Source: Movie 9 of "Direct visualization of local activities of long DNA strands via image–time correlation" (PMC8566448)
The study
The authors film purified bacteriophage T4 DNA (166 kbp, contour length 57 µm) in propanol–water with an antagonistic salt, PPh4Cl (hydrophobic cation, hydrophilic anion), and analyse the movies by correlating pixel intensities over time. There are no cells.

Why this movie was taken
It is one of a set recorded at low salt (1 mM PPh4Cl), and is a crop of the bottom-left part of one recording (Data No. 14), to be compared with another region of that recording. DNA is stained with YOYO-1 and imaged by fluorescence video microscopy (100x oil objective, about 25 °C). The camera was black and white; colours were added afterwards: green is high fluorescence, blue is the non-fluorescent background. The dye can bleach. Single panel. Camera rate about 30 frames per second; no clock or scale bar is seen in the frames supplied, and the crop size is given inconsistently (270 or 370 pixels square).

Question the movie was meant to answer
How do the shape, position and brightness of the labelled DNA change over time in this region, if at all?

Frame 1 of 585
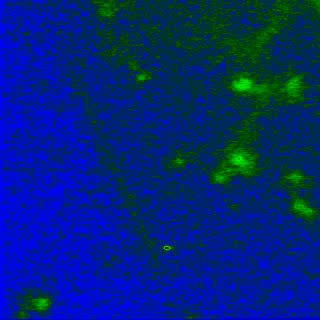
Purified T4 DNA molecules are suspended here with no proteins or cells, so anything they do comes from polymer physics and the solvent. Each 57 µm double helix is stiff over about 50 nm but flexible over its full length, so in water it forms a loose coil a few micrometres across that thermal motion constantly reshapes. Its charged phosphates repel one another. Propanol lowers the dielectric constant, which pulls counterions onto the backbone and can favour compaction. PPh4+ probably associates with both DNA and propanol-rich microdomains, while Cl− prefers water. The experiment asks whether, at 1 mM salt, parts of a strand fluctuate, move or change density independently. YOYO-1 intercalates along the helix, so its brightness roughly reports local DNA density, subject to focus and bleaching.

At the start the DNA is unevenly distributed and neither fully stretched nor uniformly compact. Several dense bodies carry dimmer extensions: one trails a tail toward a neighbour, and another is joined to a smaller lobe, suggesting partly folded strands or touching molecules. Fainter spots and haze are probably thinner or out-of-focus DNA. The tiny, sharp ring is more likely a camera defect than DNA. One frame cannot show which parts are mobile or anchored.

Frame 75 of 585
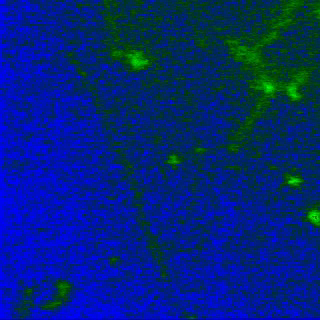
Over about 2.5 s, the DNA separates into held and mobile parts. A dim, nearly straight strand on the left and a zigzag strand on the right keep their paths, with bends and a lower tip that barely shift, so both are probably stretched and stuck to the glass at several points. Everything blurs together at about 0.5 to 0.75 s and sharpens again, which is a focus change and not unfolding. The large body over the zigzag's lower end leaves after that, staying diffuse while the strands are sharp, and uncovers the tip; it is probably the bright body now beside the upper strand, although it nearly fades out on the way. A dense patch shuttles along the zigzag, reaching the upper junction by about 0.9 s and returning to the lower bend by about 1.8 s, either slack redistributing between anchors or another coil brushing past. The lower-left coil opens into an arch and keeps reshaping, as expected for a thermally driven coil rather than a collapsed globule.

The earlier ring lasted one frame and left nothing behind, so it was probably a transient camera event, neither a fixed defect nor DNA.

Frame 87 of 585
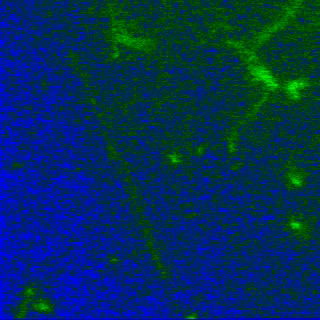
Over about 0.4 s, the mobile DNA rearranges while the held paths barely shift, so the strands' motion is local. On the zigzag, the dense patch at the lower bend brightens, then spreads back up the middle segment, repeating its earlier to-and-fro. Such reversals fit slack DNA shuttling thermally between anchors, but the patch briefly bridges to the neighbouring body, so a touching coil remains possible. The lower segment bows near its tip, suggesting looser attachment between its ends.

The upper-left coil drifts upward, spreads and dims beside a thin strand whose lower end stays put; it may be tethered there, and unfolding or defocus could explain the dimming. The lower-left arch's right limb contracts within about 0.15 s, briefly re-extends, then contracts again: reversible coil fluctuation, not stable collapse. A free-looking body moves inward from the right edge.

Dark centres that flicker in the brightest bodies are display saturation, so they report dense DNA and not holes in a coil.

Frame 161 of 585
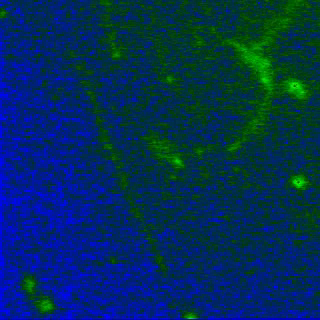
Over about 2.5 s, thermal motion keeps moving DNA density along the held strands while their anchor points stay put. On the zigzag, the dense patch climbs to the upper junction, returns to the lower bend, then moves up and spreads through the middle segment. The neighbouring body changes shape in place without making these trips, so slack DNA shuttling between anchors now looks likelier than that coil brushing past. The lower segment ends bowed outward with its tip fixed, again suggesting looseness between attachments.

The long left strand carries a travelling patch too: it appears on the lower part, climbs about a quarter of the strand's length toward the upper end in about 1.3 s, then fades near the middle. Sliding local slack would do this, but a free coil moving alongside could look the same.

The incoming body crosses leftward, alternately diffuse and compact, and overlaps a stationary spot, suggesting a free coil carried by diffusion and perhaps weak flow. Contact is unproven.

The upper-left coil is gone but its thin strand remains, weakening my suggestion that they were tethered.

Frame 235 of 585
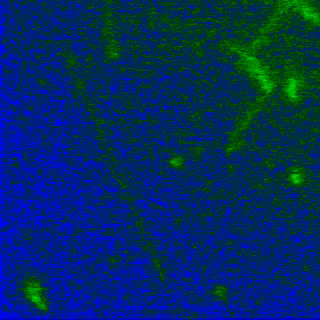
Thermal fluctuations keep redistributing DNA along the held zigzag without releasing it. Its dense patch drops to the lower bend, becomes compact just above it, then spreads upward, reaches the upper junction and ends stretched back down the middle segment. These repeated reversals within fixed bends again favour slack shuttling between anchors over one-way drift or lasting collapse. The lower segment's bow straightens early while its tip stays put, supporting loose attachment between them.

The crossing coil spreads, then is gone within about 0.4 s, leaving the stationary spot it had overlapped. It probably diffused out of focus: the spot is no brighter than before the coil arrived, so the coil did not collapse onto it. The spot's unchanged position suggests a small piece stuck to the glass.

The lower-left lobes separate and merge repeatedly without drifting apart, consistent with one flexible molecule. Another body enters at the upper right and extends beside the zigzag's upper strand; whether they join is unclear. The long left strand keeps its path and shows no lasting loss of brightness, so most of its DNA stays attached and stretched.

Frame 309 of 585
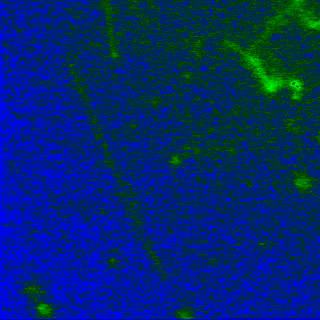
The zigzag strand has parted from its lowest anchor and recoiled. Its lower segment stays stretched to the same tip for about the first 1.4 s; then its outer part empties within a single frame, and about 0.25 s later a short, bright hook sits at the lower bend. By the end the DNA is concentrated at that bend, and the tip has not been re-extended. A stretched strand has few available conformations, so once freed, entropic elasticity probably pulls it back into a coil, slowed by solvent drag. A dot, dimmer than the strand's end was, stays on the vacated tip, so the chain may have snapped beside its anchor, perhaps by the light damage that intercalating dyes often cause (PMC6868158); clean release from a spot already there is also possible. A free coil passes below the tip at that moment without visible contact. The remaining bends hold, and density still shifts along the middle segment. The retracted mass now bridges to the neighbouring body, but overlap does not prove joining.

The lower-left molecule stays mostly two-lobed, its upper lobe dimming last. The long left strand keeps its path and brightness.

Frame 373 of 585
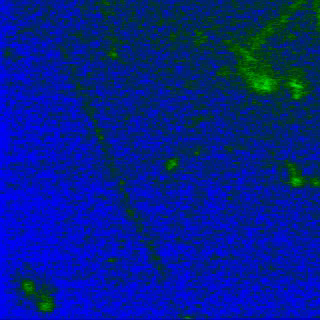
The recoiled zigzag strand now behaves as a tethered, fluctuating coil. Over about 2.1 s its lower path stays empty, so the freed DNA neither re-extends nor finds its old anchor. Its mass first becomes very compact and bright at the lower bend, spreads up the middle segment, bows toward the left, then gathers into a broader, dimmer lobe. This reversible swelling fits a coil exploring conformations rather than a collapsed globule, though part of the late dimming may be optical, since the diffuse background also falls across the whole field in the last 0.2 s. Through all these changes the densest DNA keeps returning to the lower bend, so a tether there is likely even though the lobe ends just left of it; the upper junction also keeps its place.

The neighbouring body is bridged to this coil, separates, touches again and ends apart, which makes permanent joining unlikely.

The body near the right edge stays compact, then extends a short arm upward. The lower-left molecule remains two-lobed and its upper lobe regains brightness, so its earlier dimming was reversible. The long left strand keeps its path, consistent with continued anchoring.

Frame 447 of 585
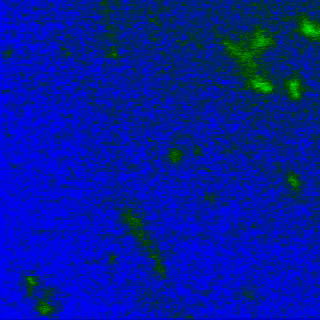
The long left strand has parted at its upper anchor and is recoiling toward its held lower tip. It spans its full path until about 1.9 s into the interval, then shortens to about two-thirds within 0.13 s, half by 0.3 s and a third by the end. Its total brightness is roughly conserved while DNA thickens toward the free end, so it is gathering there, not leaving focus. The slowing fits entropic retraction, in which tension relaxes from the freed end inward against solvent drag. The shortening runs through the middle without stopping, so my suggestion of several firm attachments was probably wrong for this strand.

The vacated anchor keeps a dot that becomes nearly twice as distinct as the strand leaves. A severed stub coiling onto its attachment would do this, so a break close to the anchor is likelier than clean detachment. The zigzag's upper strand retracts within about 0.07 s of the same moment, leaving a lobe near the junction; its far anchor is out of view here, but an overlapping crop of the same recording shows a short piece left behind there. A shared trigger is possible, yet stuck spots do not shift, so a stage jolt is unlikely.

The zigzag's lower mass still fluctuates near its bend, the lower-left molecule remains two-lobed, and a free coil drifts in beneath the left strand's lower tip.

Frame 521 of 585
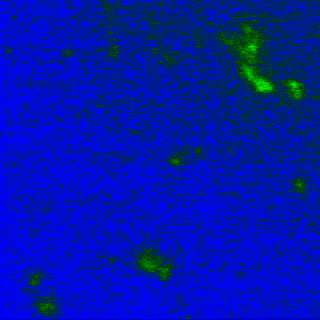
The recoiled left strand has relaxed into a coil tethered at its lower tip. Retraction is not one smooth collapse: for about the first 0.6 s its DNA stays drawn out along the old direction but spreads and dims; at about 0.8 s it leans over at a new angle, by about 1 s it gathers near the tip, then it loosens and finally contracts into a broad lobe that ends leaning left. The tip barely moves, so thermal motion probably swings and stretches the chain about one remaining attachment. A bright spot just past the tip, seen until about 0.7 s, is mostly separate from the strand and follows a free coil that had drifted in there, so it is probably a passing molecule rather than the strand's own DNA.

The zigzag's DNA first aligns between junction and lower bend, then, at about 2.1 s, folds into an upper arc and a lower hook with a gap between. By the end they almost rejoin, so a thin or defocused link is likelier than breakage, though two molecules remain possible. Its lower mass keeps returning to the bend, supporting a tether there. The upper-right body leaves past the right edge; the lower-left molecule stays two-lobed.

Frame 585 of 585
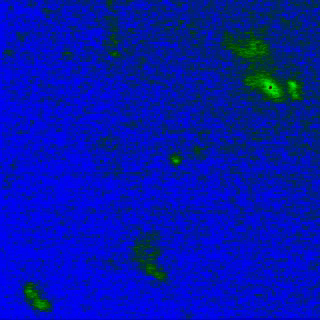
The left strand's DNA keeps breathing about its held lower tip. It gathers into a compact, bright coil within about 0.4 s, stays dense until about 1 s, then loosens, dims and ends drawn out up and to the left. Re-extension after compaction supports a tethered, thermally fluctuating coil over a collapsed globule; the dimming probably reflects DNA spreading or leaving focus.

The zigzag's DNA remains in two masses. The lower one becomes very compact, then elongates, while a faint link to the upper mass appears and fades. One molecule with a thin connecting stretch is likely, but two touching coils remain possible. The lower-left lobes draw together and finish joined, strengthening the single-molecule reading.

The small body near the right edge disappears between about 0.7 and 1.1 s, probably by leaving focus. The thin upper-left strand and the stationary central spot persist, so attachment still constrains some DNA while loose segments change shape and local density. Persistent bright masses argue against bleaching as the main cause of these changes.

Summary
T4 DNA is a long, charged, flexible polymer. Thermal motion continually reshapes it, and anything that holds it, probably the glass, limits where it can go. Over about 19.5 s (from frame number at 30 frames per second), coils change shape and drift while two strands stay extended along fixed paths. Up to about 9 s, dense DNA shifts back and forth along the zigzag strand, probably as slack between anchors. At about 9.2 s the zigzag's lower segment parts from its tip within one frame and recoils. At about 14.3 s the long left strand parts at its upper anchor, shortening to about two-thirds within 0.13 s, half by 0.3 s and a third by 14.9 s; the zigzag's upper strand retracts at almost the same moment. Entropic elasticity against solvent drag probably drives these recoils. The left strand's recoiled DNA then spreads, gathers and re-extends about its held lower tip until the end, behaving as a tethered coil, not a collapsed globule.

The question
The movie answers partly. Shape and local brightness fluctuate reversibly in loose DNA, while held points barely move; free bodies drift, enter or leave. Superimposed on this are abrupt changes that did not reverse within the movie. Frame 87 shows both strands extended, frame 309 the zigzag's lower path empty, frame 447 the left strand shortened, and frame 585 its remaining coil. Brightness is harder to interpret. Local brightening during recoil reports DNA gathering, because the left strand's total signal is roughly conserved. The diffuse background falls by about half, partly in one abrupt step near 12.5 s, yet the thin upper-left strand keeps most of its brightness above it. Several stuck spots lose about 20–45%, so some bleaching does occur. Molecule identity is uncertain, and without a salt-free control the role of PPh4Cl cannot be judged. A companion crop (Movie 8) holds twice as many frames for the same events; if those are all distinct, every time given here doubles.

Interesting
First, breaks come close together. Near 14.3 s two strands let go within about 0.07 s. At 9.2 s the zigzag's release is followed about 0.2 s later by another stretched strand parting in Movie 8. A shared trigger such as flow is possible, but stuck spots do not shift and other stretched strands hold, so coincidence remains; confidence is low. Tracer beads and repeated recordings would test this.

Second, the strands probably snapped beside their anchors rather than unsticking cleanly. The left anchor's dot becomes nearly twice as distinct as the strand leaves and persists, a dot stays on the zigzag's vacated tip, and Movie 8 shows a short remnant at the upper strand's anchor. Intercalating dyes often cause light-induced DNA breakage (PMC6868158), although nothing here reports the cause. Confidence is moderate for breakage and low for light as its cause. Varying light dose and adding oxygen scavengers would help.

Third, dense DNA repeatedly reverses direction along the zigzag, and a patch climbs about a quarter of the left strand's length in about 1.3 s. This suggests slack passes along partly held segments, so density can move without the whole molecule moving. Confidence is moderate, since a second coil could contribute. Two-colour labelled molecules, or sequence-specific marks along one molecule, would separate these, and changing salt would test whether PPh4+ alters the exchange rate.

